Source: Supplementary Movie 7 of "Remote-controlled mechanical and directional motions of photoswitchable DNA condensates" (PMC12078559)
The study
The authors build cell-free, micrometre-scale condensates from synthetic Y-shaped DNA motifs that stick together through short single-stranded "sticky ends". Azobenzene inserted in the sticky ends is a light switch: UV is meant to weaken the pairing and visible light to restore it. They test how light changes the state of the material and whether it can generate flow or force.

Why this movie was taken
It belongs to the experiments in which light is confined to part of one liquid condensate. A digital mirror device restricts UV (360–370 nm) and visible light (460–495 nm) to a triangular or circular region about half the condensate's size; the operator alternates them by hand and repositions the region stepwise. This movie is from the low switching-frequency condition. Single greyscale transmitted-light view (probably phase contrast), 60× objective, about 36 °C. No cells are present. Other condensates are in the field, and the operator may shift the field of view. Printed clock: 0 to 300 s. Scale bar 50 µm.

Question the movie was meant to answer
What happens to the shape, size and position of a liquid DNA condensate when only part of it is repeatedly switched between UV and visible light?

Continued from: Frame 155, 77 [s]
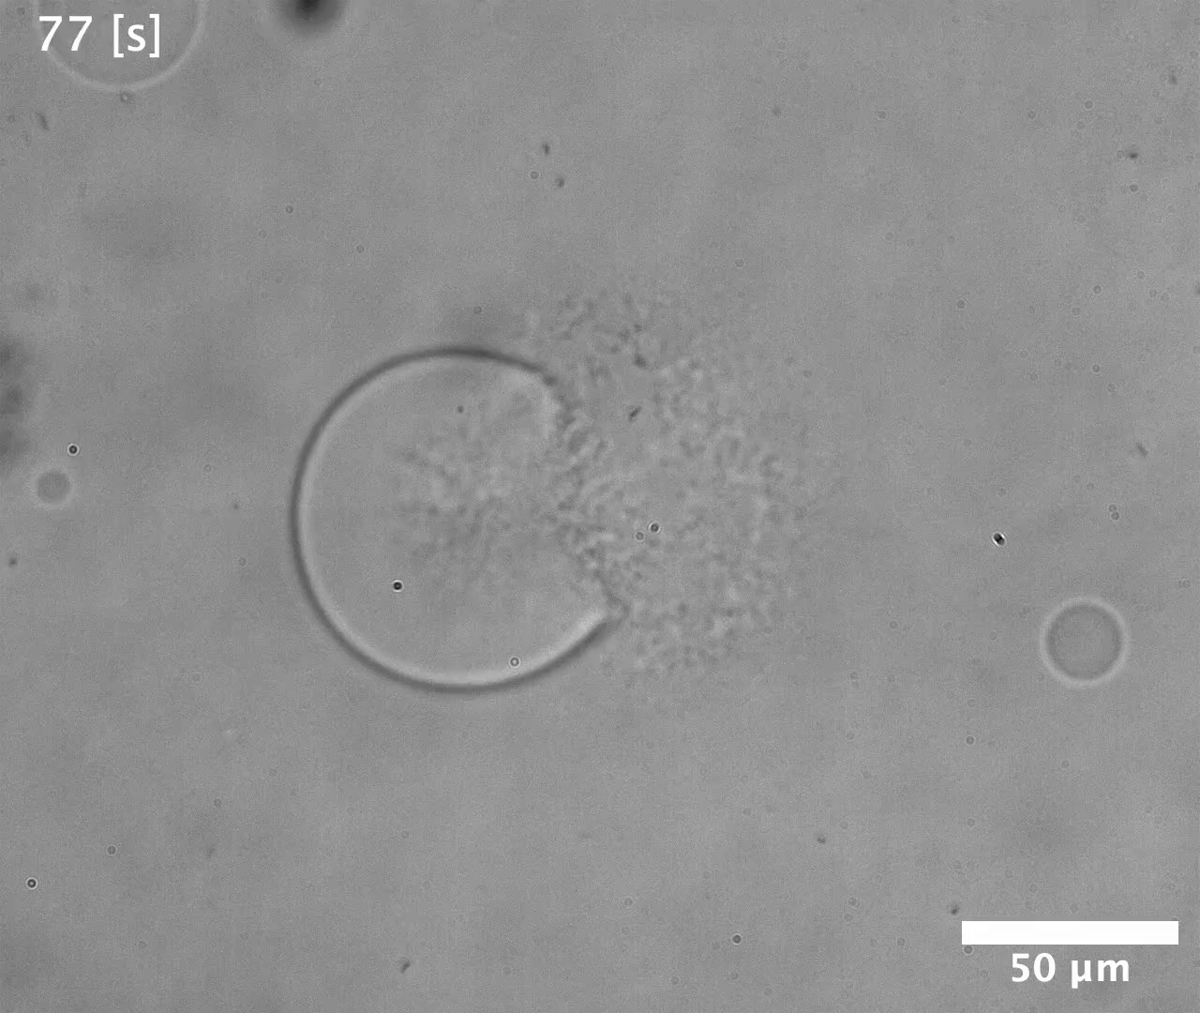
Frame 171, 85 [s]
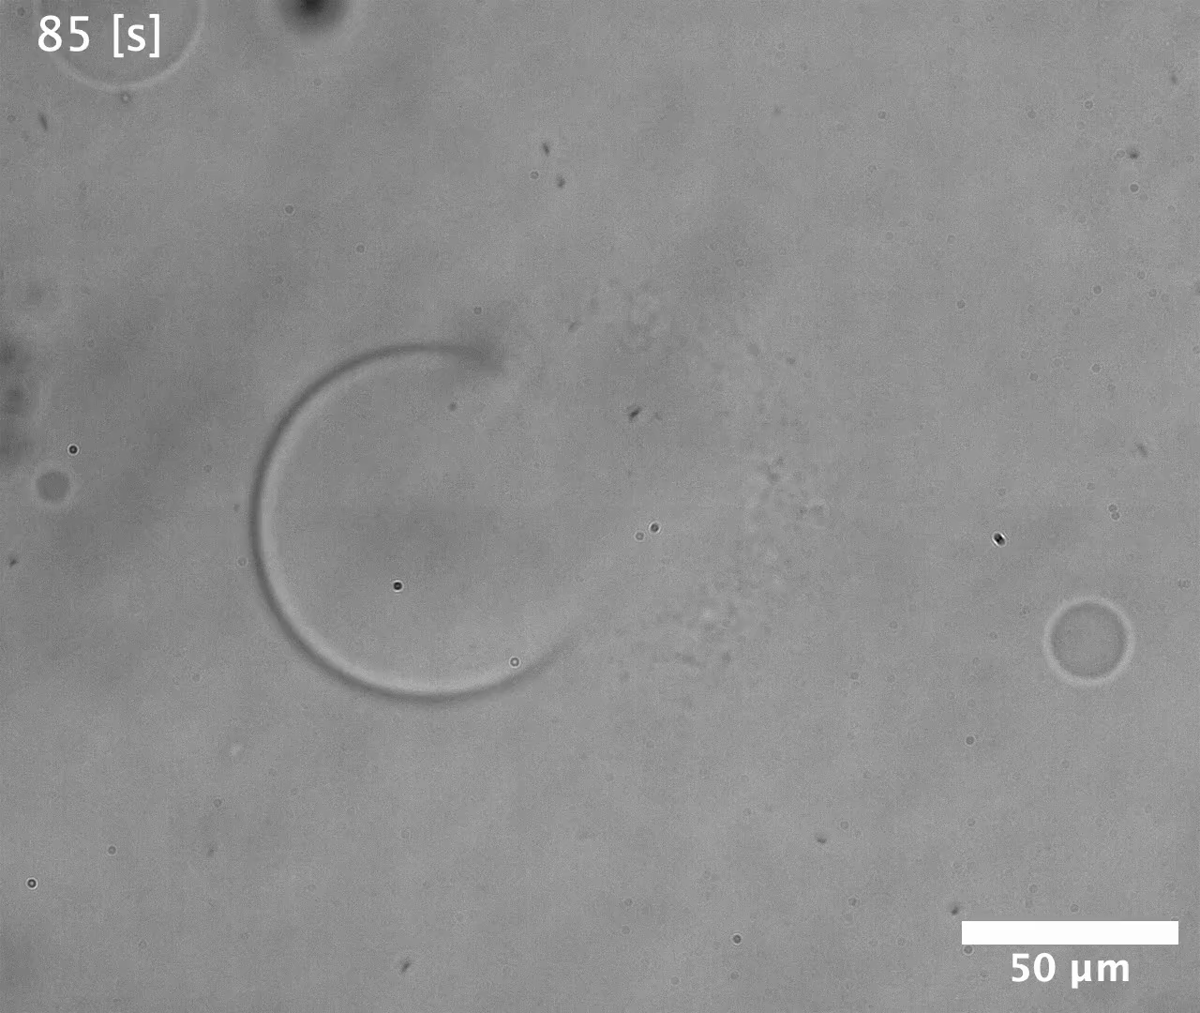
The operator appears to have switched back to UV, and the DNA that had been re-bonding falls apart again, driving the fastest displacement so far. The droplet is nearly still until 82 s, so the slow shift has stalled. After a bright flash at 84 s, the far edge advances about 6 µm by then and about 9 µm by 85 s, roughly 3 µm/s.

Most domains inside and beside the remainder vanish within about 3 s, whereas they took tens of seconds to coarsen: unpairing sticky ends is fast, but rebuilding domains requires motifs to meet and fuse. An outer arc of domains survives, probably beyond the lit region.

Both boundary ends dissolve back, widening the opening from about 56 to 67 µm. A small internal particle shifts nearly 2 µm away from the light, and the neighbour beyond the dispersed DNA moves about 1 µm the opposite way. Opposite motions hint at local expansion, though Marangoni flow may contribute. Visible-light recovery has apparently recharged the push.

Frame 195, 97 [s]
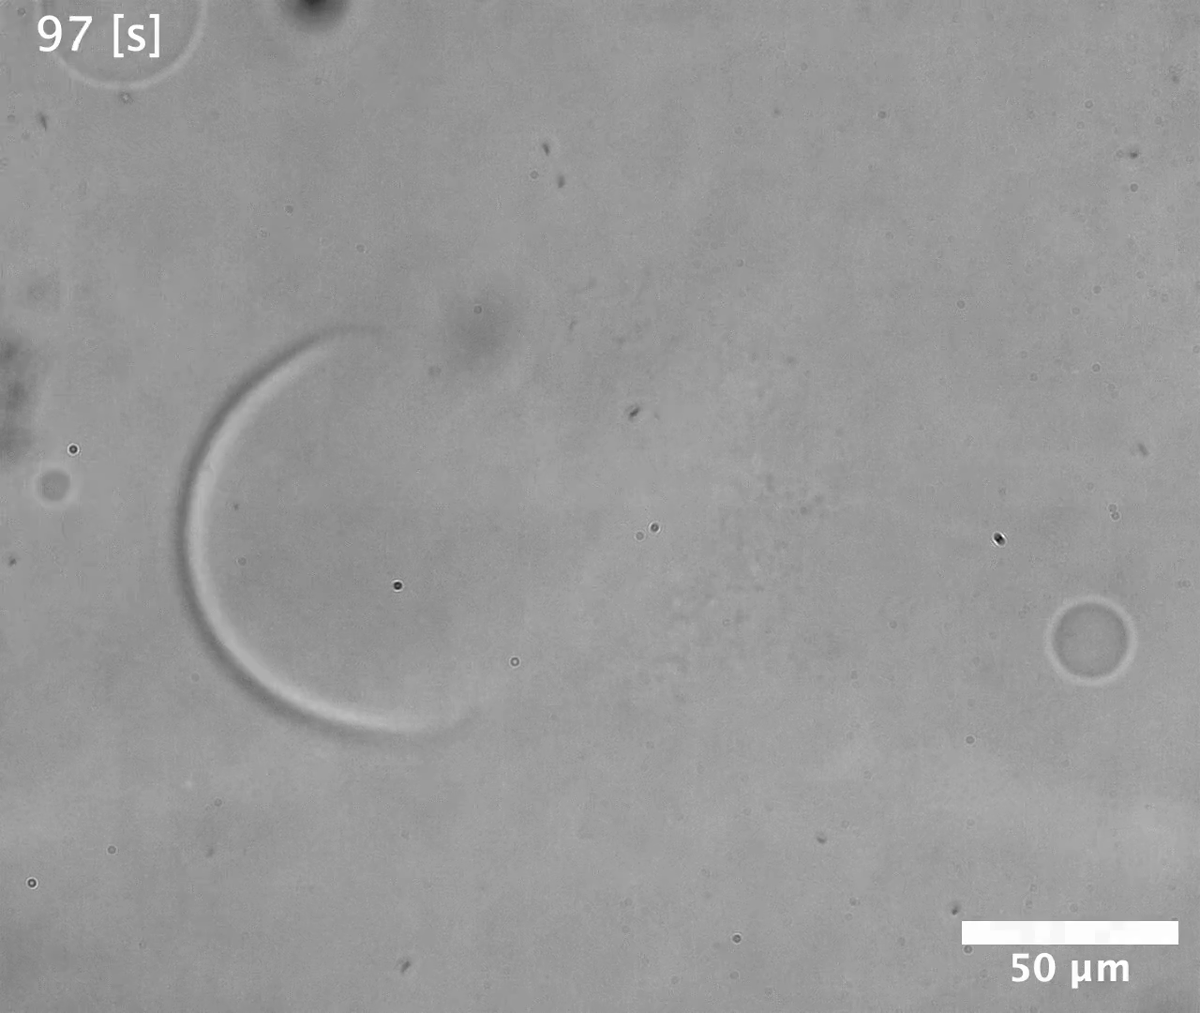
The renewed push is now sustained without further light: no bright patch is seen after 84 s, yet the far boundary of the DNA remainder moves another 16–17 µm, slowing from nearly 2 to about 1.3 µm/s and then holding that pace. The brief dose probably left swollen, unpaired network and a tension imbalance that keep working in the dark, as after the first dose but much more strongly. The two boundary ends still recede by more than 20 µm and the opening widens from about 67 to 90 µm, perhaps as unpaired motifs mix into bonded network.

The remainder also spreads sideways, its height growing from about 80 to 94 µm as its curvature flattens. A particle near the upper rim, which has moved with the flow before, travels about 9 µm up and outward. This diverging flow strengthens the case for swelling of the unpaired network, though Marangoni flow may still contribute. The boundary softens and broadens, perhaps a shallower density step or a tilted interface.

The outer domains fade gradually, probably as motifs dilute or mix with unpaired ones. Neighbouring condensates remain intact.

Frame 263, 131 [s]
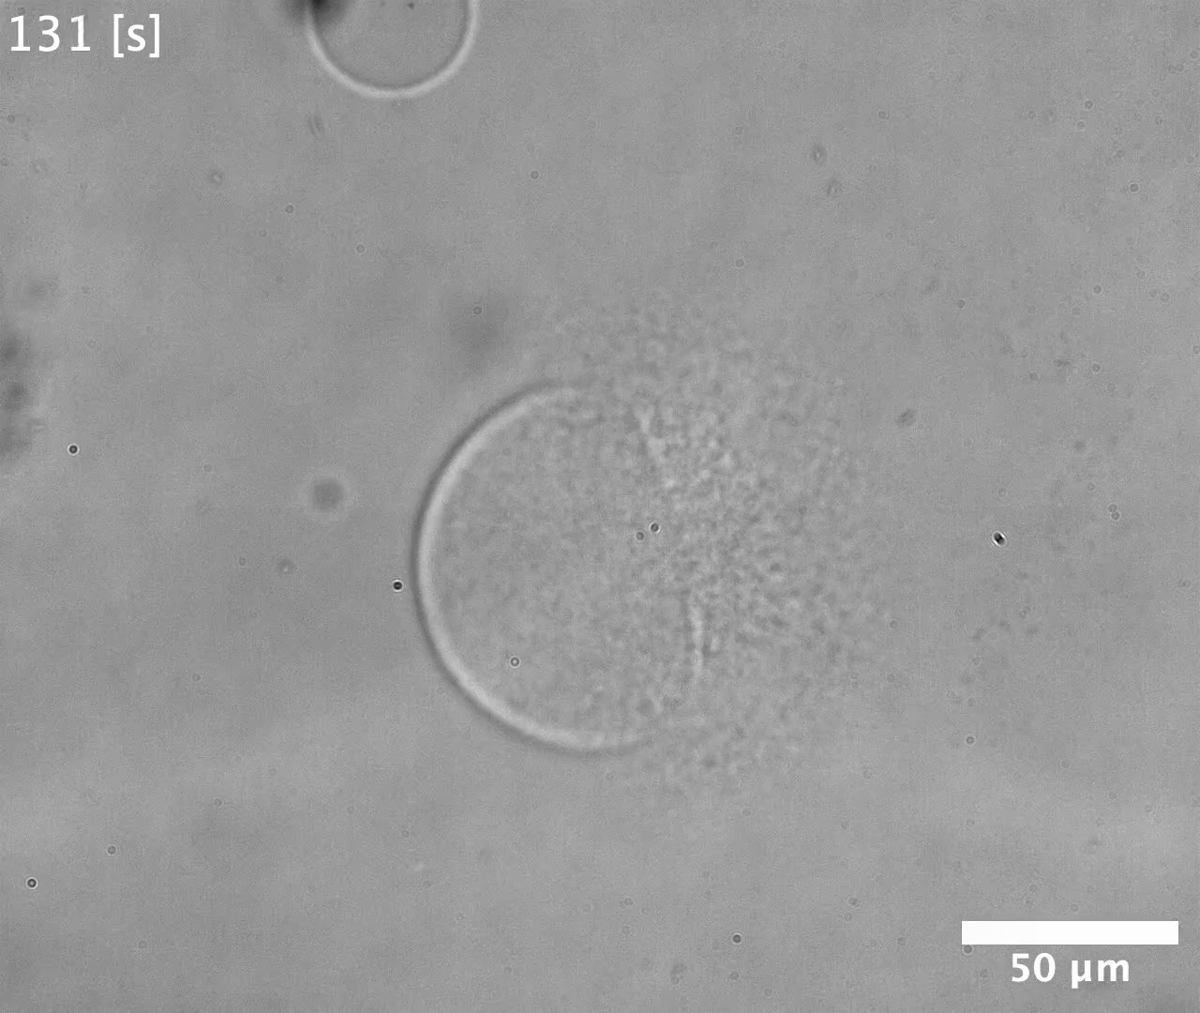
The push runs down in the dark, then re-bonding pulls the swollen DNA remainder inward. Measured against neighbouring condensates, because the view is shifted about 63 µm at 111–112 s, the far edge advances 19 µm by 120 s, slowing from about 1.2 to below 0.3 µm/s. No light flash is seen in this time. The remainder swells from about 94 to 102 µm tall while its rim fades, as if its own network were loosening and diluting. Yet a faint outline grows across its lit face from about 106 s and grains line the rim by 118–120 s, so some separation from the dispersed DNA precedes any visible-light dose, perhaps as motifs redistribute.

A flash saturates the field at 121–122 s, probably visible light, and grains fill remainder and dispersed zone by 123 s, coarsening afterward. The far edge then retreats about 10 µm, three quarters of it by 126 s, and the height falls to about 85 µm. This rapid shrinkage strengthens the swelling explanation, though restored tension may help. A net advance of about 9 µm remains. Segments of the lit face brighten into lines, and faint older domains lie stranded behind, suggesting lost material.

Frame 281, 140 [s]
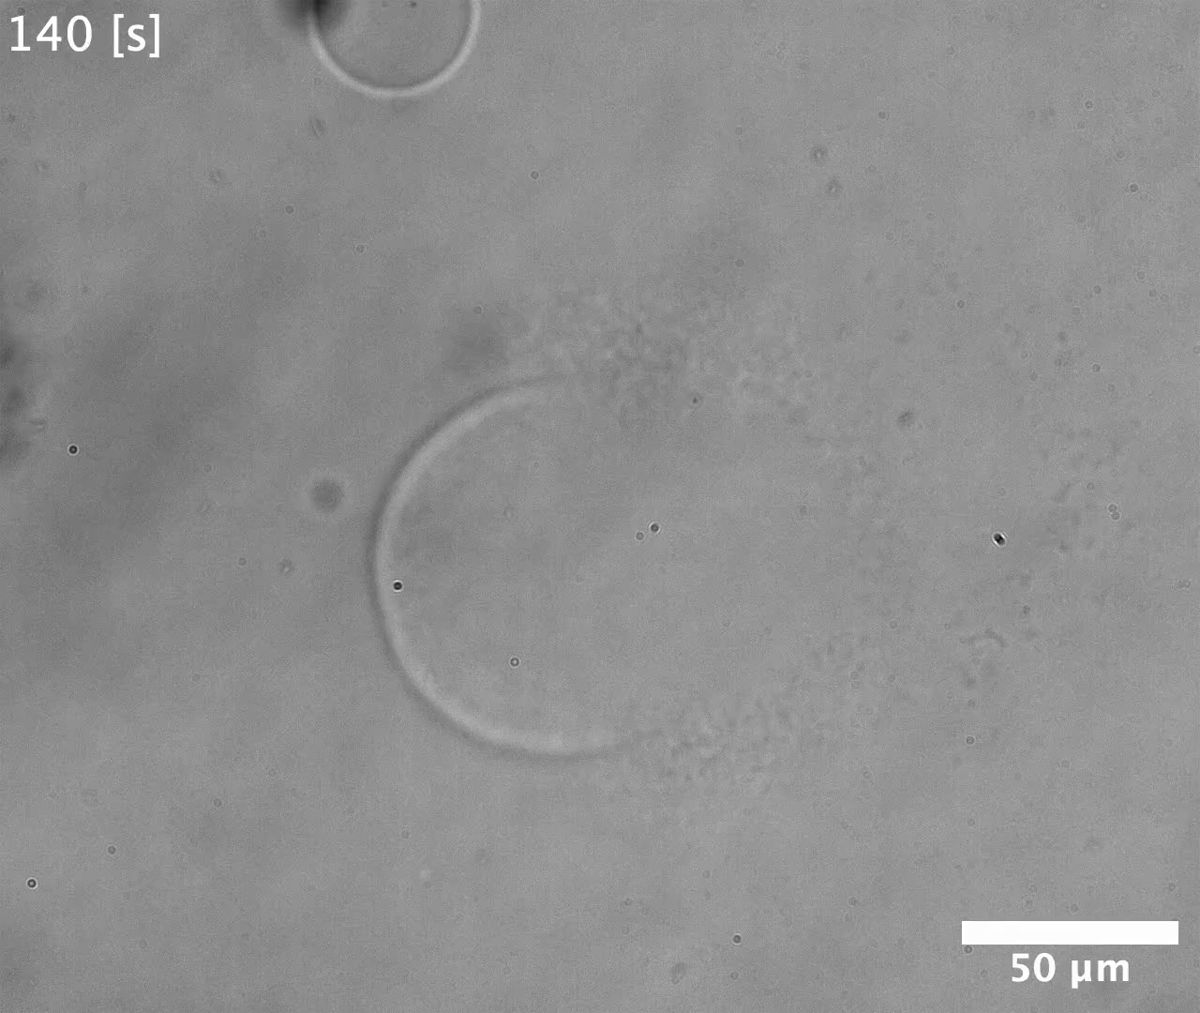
The re-bonded DNA remainder first finishes contracting, then a third light-driven dissolution, probably UV, throws it forward again. Until about 137 s the far edge slips back another 2 µm and the height falls from about 85 to 81 µm, while grains and the bright segments of the lit face persist. A flash at 137–138 s, centred beside that face, is followed by their loss. The far edge advances about 12 µm by 140 s, near 4 µm/s, the fastest push yet, and more than cancels the recoil. The neighbouring condensate stays put, so this is real displacement.

The height rebounds to about 88 µm and the rim softens, as expected if unpaired network swells. However, a particle near the upper end of the opening moves about 4 µm toward the unlit side, although radial swelling from the light's centre should push it the other way. If it tracks DNA flow, directed transport, perhaps Marangoni flow, contributes too. Domains survive above, below and behind, probably outside the strongest light.

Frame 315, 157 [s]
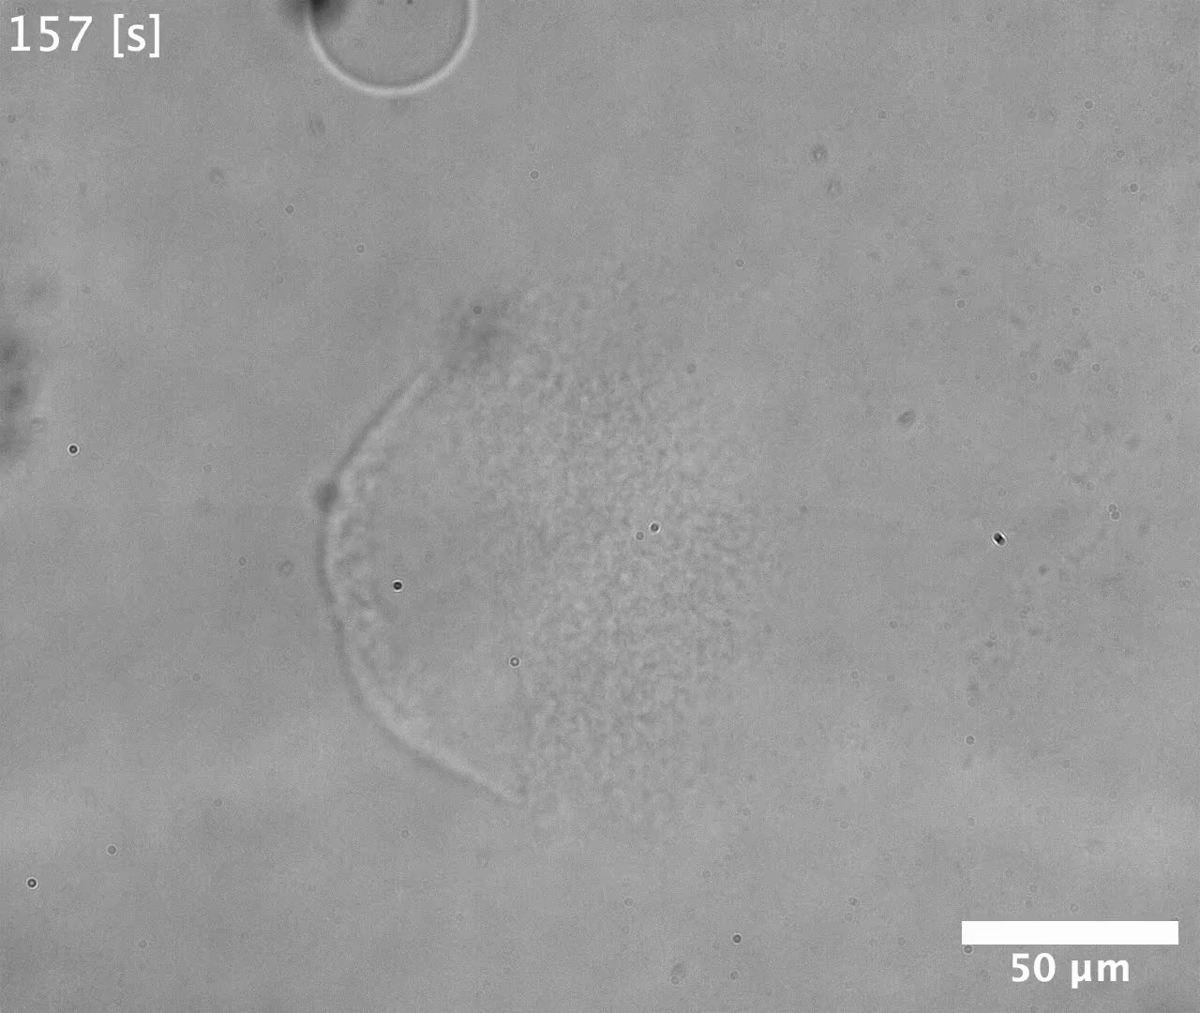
The third push is renewed by a second dose, then returning cohesion pulls the DNA back. The far edge first advances at about 1.3 µm/s. A bright patch beside the remainder at 146–147 s is followed by loss of the surviving domains above and below, so it was probably UV, and the pace rises to nearly 1.8 µm/s before easing to about 1 µm/s. The edge gains 18–19 µm by 154 s, then recoils 7–8 µm by 157 s, leaving roughly 11 µm of net gain in this interval. The neighbouring condensate stays put.

By 154 s the remainder is a shallow, faint crescent, its opening widened from about 85 to over 105 µm. A small particle above the lit centre drifts about 7 µm outward, this time consistent with swelling, though Marangoni flow is not excluded.

A field-filling flash at 155–156 s is probably visible light, and at 157 s fine grains fill a band about 130 µm long and line the inner rim as sticky ends re-pair. Their simultaneous appearance with the recoil links contraction to re-bonding. The rim is now kinked rather than round, suggesting uneven tension or local pinning, including where it crossed an unmoving dark body.

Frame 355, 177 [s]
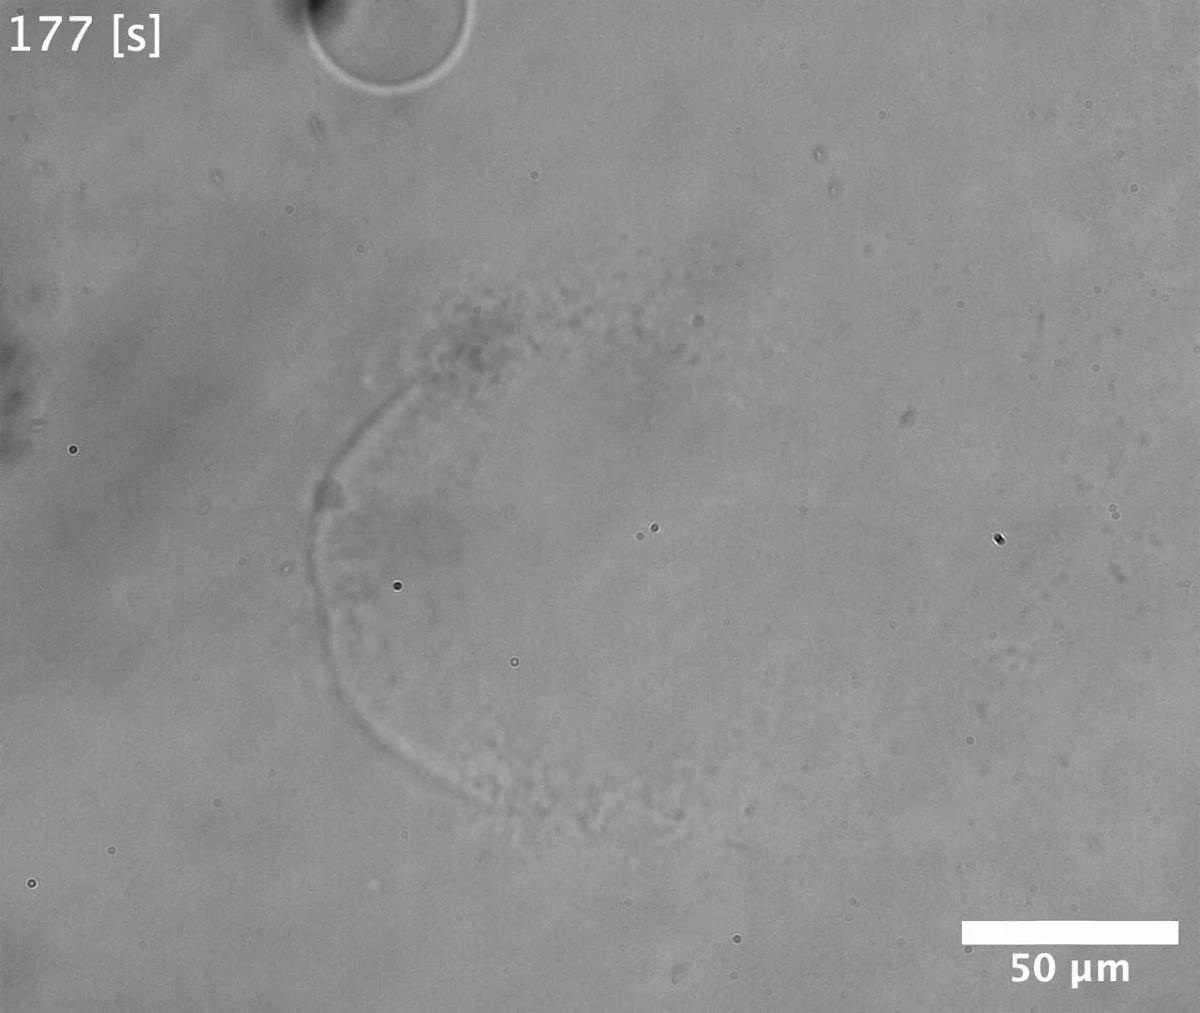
The DNA remainder first completes its visible-light recoil, then a fourth dissolution, probably UV, pushes it forward more weakly. Until 164 s the far edge slips back about 8 µm, the opening narrows from roughly 103 to 90 µm, and the kinked rim relaxes into a smooth arc, so the re-bonded material still flows rather than setting like a gel. Beside it the grains coarsen into a denser mesh that reaches about 10 µm farther out, and contraction and re-bonding again go together.

A flash at 167–168 s, centred within that mesh, is followed by loss of the central domains by 170 s, while bands above and below survive to 177 s, probably beyond the strongest light. The far edge advances 9–10 µm, at about 1.4 µm/s at first and near 0.5 µm/s by the end, against nearly 4 µm/s for the third push, and re-crosses the unmoving dark body. Net gain is only 1–2 µm, while the neighbour barely moves. The remaining network is probably thinner and farther from the light's centre, leaving less bonded material to drive flow, whether by swelling or Marangoni stress.

